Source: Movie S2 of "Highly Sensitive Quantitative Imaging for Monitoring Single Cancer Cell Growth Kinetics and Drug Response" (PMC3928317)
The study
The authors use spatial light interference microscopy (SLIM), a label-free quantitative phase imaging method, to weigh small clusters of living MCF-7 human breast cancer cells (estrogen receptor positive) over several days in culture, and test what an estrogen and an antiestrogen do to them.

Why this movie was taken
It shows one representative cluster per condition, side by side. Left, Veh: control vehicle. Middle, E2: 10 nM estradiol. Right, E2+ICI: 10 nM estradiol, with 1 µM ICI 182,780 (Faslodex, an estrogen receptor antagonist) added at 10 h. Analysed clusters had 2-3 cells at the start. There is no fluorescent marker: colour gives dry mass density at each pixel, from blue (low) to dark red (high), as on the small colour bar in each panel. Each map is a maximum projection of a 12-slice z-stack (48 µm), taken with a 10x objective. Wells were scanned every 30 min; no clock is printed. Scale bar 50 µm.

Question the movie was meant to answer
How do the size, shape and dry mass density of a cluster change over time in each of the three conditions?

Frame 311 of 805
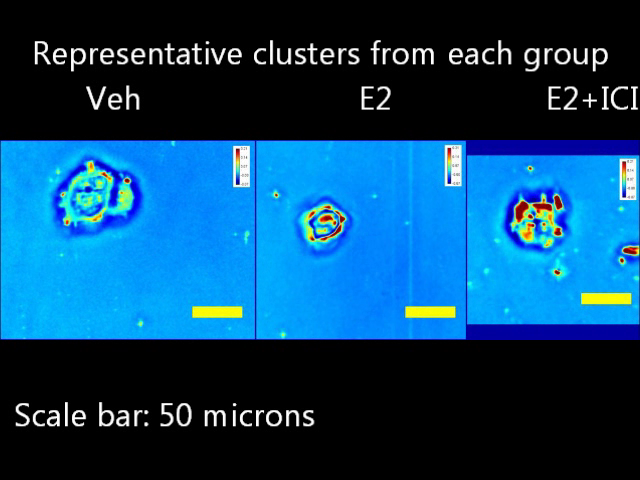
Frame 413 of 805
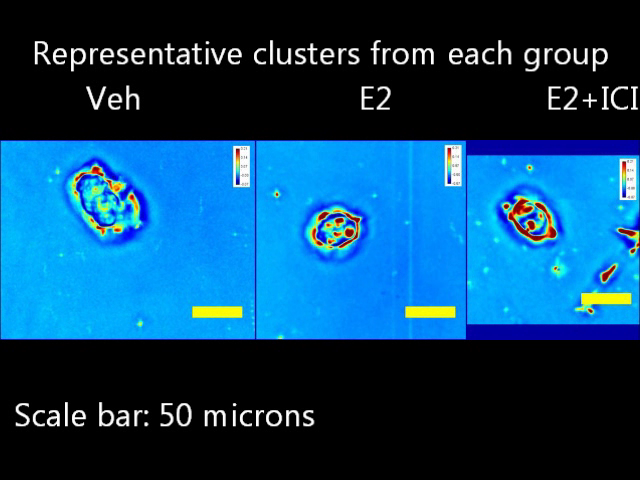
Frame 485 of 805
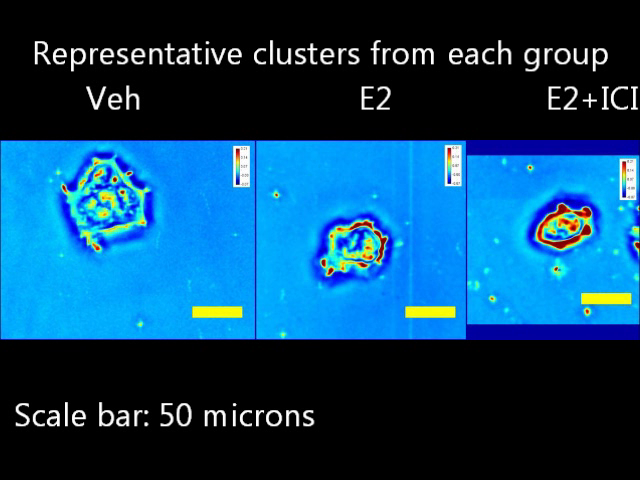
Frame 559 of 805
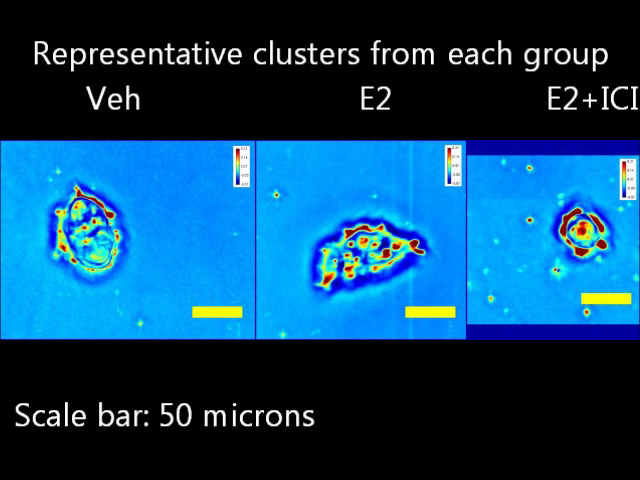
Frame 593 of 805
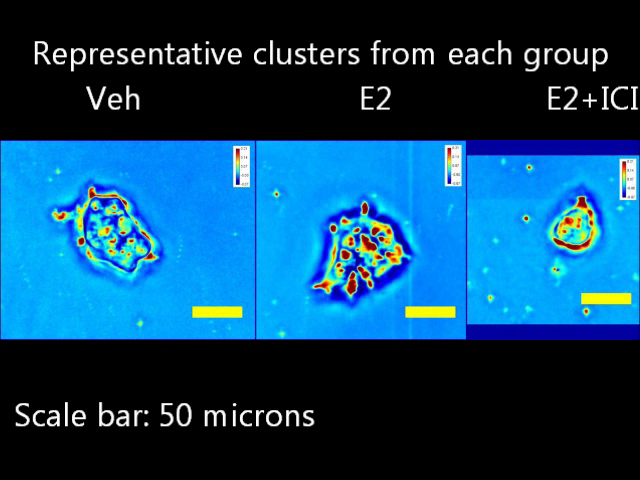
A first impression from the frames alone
Growth under ICI looks biphasic: a long plateau, then renewed mass gain and spreading. Seen: the cluster stays a compact body, about 40-65 µm, from around frame 367 to 661. It opens to about 95 µm by frame 687 and ends near 105 by 90 µm while still dense. My earlier mapped-mass readings were level from about 30 to 65 h, then rose to nearly four times the start. Known: fulvestrant degrades the receptor and arrests MCF-7 cells in G1, so one steady slowdown would be the simple expectation. Inference: a pause followed by resumption could mean drug depletion, estradiol-independent signalling, or a resistant subset in a colony founded by very few cells. The average 54 h doubling time would hide this. The main alternative is that thick rounded cells under-report phase, which would create a false plateau.

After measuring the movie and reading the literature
Drugged colony slows, then spreads, as undrugged one does
One breast cancer colony given an estrogen blocker stays compact and gains little measured mass for about 30 hours and then opens and grows faster, but its rounding exaggerates the pause and an undrugged colony beside it also goes compact and then speeds up, so escape from the drug is not shown.

What cannot be tested comes first. The claim of drug escape needs re-dosing, receptor or cell-cycle stains, raw halo-free mass, and many colonies. None exist here. The movie has one ICI colony.

What is seen. The E2+ICI colony is compact, about 53-71 um long, from frame 367 to 627, opens from about 661-687, and ends about 123 um long. It had already opened once, at frames 253-345, and rounded up again. If the negative halo is ignored, mapped mass climbs to 34 h, is nearly level to 66 h (0.0032 per h), then climbs again at 0.024 per h, as the first reader said.

How much is optical. Positive mass rises 1.4-fold in about 9 h as the colony first opens, then falls about 8% as it rounds, and clipped pixels are about twice as common in the compact phase. Shape therefore affects the reading. Counting halo in nine ways, the middle phase is never flat: 0.006-0.009 per h, above zero in 9 of 9. But the late rate is higher in 8 of 9, and BIC prefers two breaks in 5 of 9 and one break in 4 of 9. This went against my first conclusion that the restart vanishes. Halo counting also fails to remove the jump at the first opening, so it is not true mass. A modest slow-then-faster course remains; the size of the optical part is unknown.

Is it the drug? The undrugged E2 colony is open at frames 207-231, compact at 311-413, and open again from about 485-505; its mass is level at 24-42 h and it speeds up late in 12 of 12 measures. The vehicle colony opens late too, but shows no late speed-up when halo is counted (0 of 9), which goes against me. In Movie S1, 2 of 8 ICI clusters are flat then rise, 5 drift up and 1 shrinks.

The paper. Fig 3A shows this colony compact at 67 h and open at 90 h; Fig 3B plots an ICI dip at 30-45 h, a rise to 75-90 h and a fall. Fig 2 shows flat-then-rising curves in all three groups. The text names only one break, at two-fold mass. Nearest other work, PMC9360018, shows fulvestrant slowing mass gain in cell clusters.

Verdict. Compact phase and late opening: confirmed, 1 of 1. Level plateau: only in halo-ignoring mass. Weaker two-phase course: partly supported. Drug depletion or resistance as cause: untested, about 0.1.

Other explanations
1. Late recovery caused by loss of drug action (drug depletion, ER-independent signalling). For: ICI given at 10 h, no medium replacement; fast-slow-faster course in most measures; Fig 3B dip at 30-45 h then higher rates; Veh lacks a halo-counted late speed-up. Against: the undrugged E2 colony speeds up late and more strongly; only 2 of 8 ICI clusters in Movie S1 are flat then rise; Fig 3B falls again at 90-105 h; pg/h should rise with mass even at constant specific rate. The needed tests (re-dosing, ER, EdU) cannot be run. About 0.10. 

2. The slow middle phase is wholly optical, with one true slowdown at about 32 h. For: 4 of 9 halo-inclusive variants prefer one break. Against: 5 of 9 prefer two, and late exceeds middle in 8 of 9. About 0.10. 

3. Resistant subset in a colony founded by 2-3 cells. For: clusters differ. Against: no marker; late rises occur without drug. About 0.03. 

4. Debris or neighbour merging. Small particles touch the rim around frames 619-675, small against the gain. About 0.02.

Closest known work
PMC3928317 (source, opened): nearest. Same cluster in Fig 3A; group dip then rise in ICI growth rate in Fig 3B; flat-then-rising curves in Fig 2. What is left as new: the early open-rounded-open cycle of one colony and its effect on mapped mass. 
PMC9360018 (opened at passages): QPI of MCF-7, BT-474 and MDA-MB-231; 20 uM fulvestrant shown as cytostatic slowing, resistant subpopulations tracked; different dose and microscope; no single-colony plateau and restart in the passages read. 
PMC5364506 (opened at passages): halo and phase underestimation with a SLIM module; HeLa, no rounding test. 
PMC9890056 (opened at passages): MCF-7 arrest and proliferative recovery with fulvestrant and palbociclib; six-day treatment with colonies counted after drug removal. 
PMC2882356 and PMC3617152 (search text only): G0/G1 block; ER degradation.

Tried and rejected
My first version held that halo counting removes the restart (one break). Varying threshold and margin did not bear this out: two breaks win in 5 of 9 and the late rate stays higher in 8 of 9, so I withdrew it. A check was the same script stopped by a coding error. The first segmentation lost parts of the faint Veh cluster; replaced. At threshold 0.04 the Veh fits are poor. Adjusting for log area overcorrects, because area and mass both grow. The ICI cluster was not found in Movie S1. Movie S1 boxes give area only, and several hold more than one cluster or one that moves in. Cells cannot be counted in the compact phase at 10x. Six literature searches found no fulvestrant plateau and restart in one small colony; only open titles and abstracts were searched.

